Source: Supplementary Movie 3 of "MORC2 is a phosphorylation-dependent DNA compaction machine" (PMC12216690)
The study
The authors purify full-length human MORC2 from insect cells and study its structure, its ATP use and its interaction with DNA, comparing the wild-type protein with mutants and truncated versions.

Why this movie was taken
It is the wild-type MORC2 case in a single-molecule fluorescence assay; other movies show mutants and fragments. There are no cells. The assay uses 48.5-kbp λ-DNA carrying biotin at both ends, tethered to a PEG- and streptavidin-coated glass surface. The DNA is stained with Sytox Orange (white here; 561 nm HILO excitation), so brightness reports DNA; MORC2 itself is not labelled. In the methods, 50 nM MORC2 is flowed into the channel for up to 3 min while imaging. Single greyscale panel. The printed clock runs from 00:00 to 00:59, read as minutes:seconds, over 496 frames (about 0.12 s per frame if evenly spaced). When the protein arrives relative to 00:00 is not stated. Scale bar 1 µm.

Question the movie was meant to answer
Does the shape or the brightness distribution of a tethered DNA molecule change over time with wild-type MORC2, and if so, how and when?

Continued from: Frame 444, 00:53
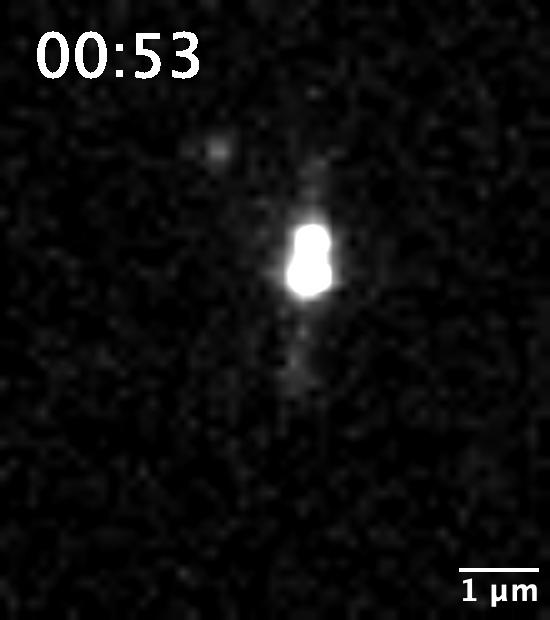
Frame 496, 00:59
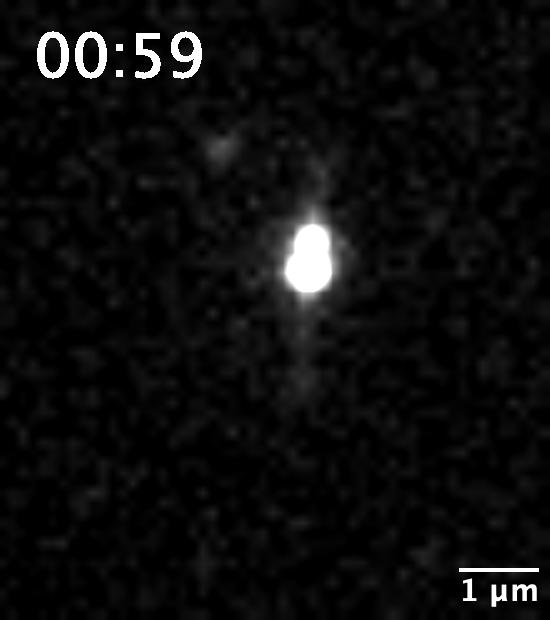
The compacted DNA ends the movie with its two clusters still paired at mid-molecule, about 21 s after they came together and with no reopening, but now packed closer. Their centres stay about 0.42 µm apart from 00:54 to 00:59, against about 0.5 µm at 00:45, and the pair is about a tenth shorter. The neck is nearly filled throughout, with only a slight notch around 00:57–00:59, so the closing seen at 00:53 has lasted. Many MORC2 contacts probably hold each cluster while letting it settle slowly against its neighbour, far more slowly than two fluid droplets would merge. The faint strands still reach tether regions about 3 µm apart, and the upper one curves slightly, so a little slack may remain uncaptured.

Overall, the DNA fluctuated freely, then gathered reversibly at one end, and from about 00:33 condensed within a few seconds into a lasting state. This fits cooperative bridging or loop trapping by MORC2. One molecule with unlabelled protein cannot tell these apart, show whether ATP hydrolysis is needed, or fully exclude surface sticking.

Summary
Each end of one slack λ-DNA is held about 3 µm from the other, although its contour is roughly 16 µm, so distant segments can meet and MORC2 could bridge them or trap loops. In pulldown assays, human MORC2 can hold two DNAs at once (PMC11879086).

From 00:00 to about 00:05 the DNA fluctuated freely, and dense patches dissolved within tenths of a second. From about 00:05 to 00:32 its slack collected at and beyond the upper anchor, switching between knots and open hooks (00:10, 00:16, 00:30). Flow drag probably held it there: DNA with the N39A mutant or the 1–603 fragment gathers the same way in companion movies. Between about 00:12 and 00:27 the Sytox signal of strand and neighbouring spot also fell by half or more, without the strand widening. That is a change in staining or illumination, not DNA loss.

From about 00:33 the DNA returned between its tethers and condensed, with one large focus within about a second and a second one joining it by 00:38. Two touching clusters then persisted to 00:59, drawing slightly closer, with only faint strands reaching the tethers. MORC2 probably locked these contacts, since free DNA should have spread again. In cells, such gathering could help MORC2 compact silenced chromatin, but this assay shows only naked DNA.

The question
Yes, both shape and brightness distribution change. An extended, mobile chain (00:00) becomes an end-gathered, reversible loop (about 00:05–00:32), then condenses over about 5 s (00:33–00:38) into two dense mid-molecule clusters. The flanking DNA dims while the tether span stays near 3 µm (00:30 versus 00:59), so slack was redistributed rather than an end released.

The movie answers how and when the DNA changes clearly, but its cause only partly. MORC2 is unlabelled, its arrival time is unknown, flow probably varied, and this is one molecule. Saturation prevents measuring how much DNA the clusters hold. Companion movies help: 1–603 DNA is swept to one end and then spreads out again, and S87A DNA stays extended for most of 11 min, both without lasting foci. N39A DNA also forms none in about 85 s, but it stays swept to one end throughout. These support full-length, wild-type MORC2 as the cause, though none is a protein-free control and none settles whether ATP hydrolysis is needed. Surface sticking is not excluded, but in the side-flow movie a focus forms near the bend of the bowed DNA, away from its tethers.

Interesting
1. Stable compaction begins late and finishes within seconds. MORC2 may need a threshold occupancy, or drag may have delayed bridging. DNA with the PD variant likewise goes from a swept hook to lasting foci within a few seconds (about 00:10–00:13 in its movie). Confidence: moderate for the timing, low for the cause. Test: labelled MORC2, a concentration series and recorded flow, with protein-free controls.

2. Two touching clusters do not merge fully in about 21 s, but their centres close from about 0.5 to 0.42 µm, mostly around 00:52–00:54. Long-lived contacts or strand tension may slow fusion. MORC2 condensates in cells are reported to fuse and exchange within seconds (PMC13189624), so DNA-bound clusters may be less fluid. Confidence: high that they persist, moderate for the slow approach, low on why. Test: unsaturated imaging, photobleaching of labelled MORC2, and singly tethered DNA to remove the tension.

3. Compaction seems to stop once the strands are nearly straight. Scaled to the signal just before condensation, they are no brighter per micrometre than one extended duplex. With about 2 µm of strand, roughly 85% of the contour would lie in the clusters. MORC2 may capture slack but stall against low tension. Confidence: moderate for the slack being used up, low for the stall, because later dye loss would make the strands look emptier. Test: vary the tether spacing, or measure the stall force with optical tweezers, using ATP, a non-hydrolysable analogue and ATPase mutants.

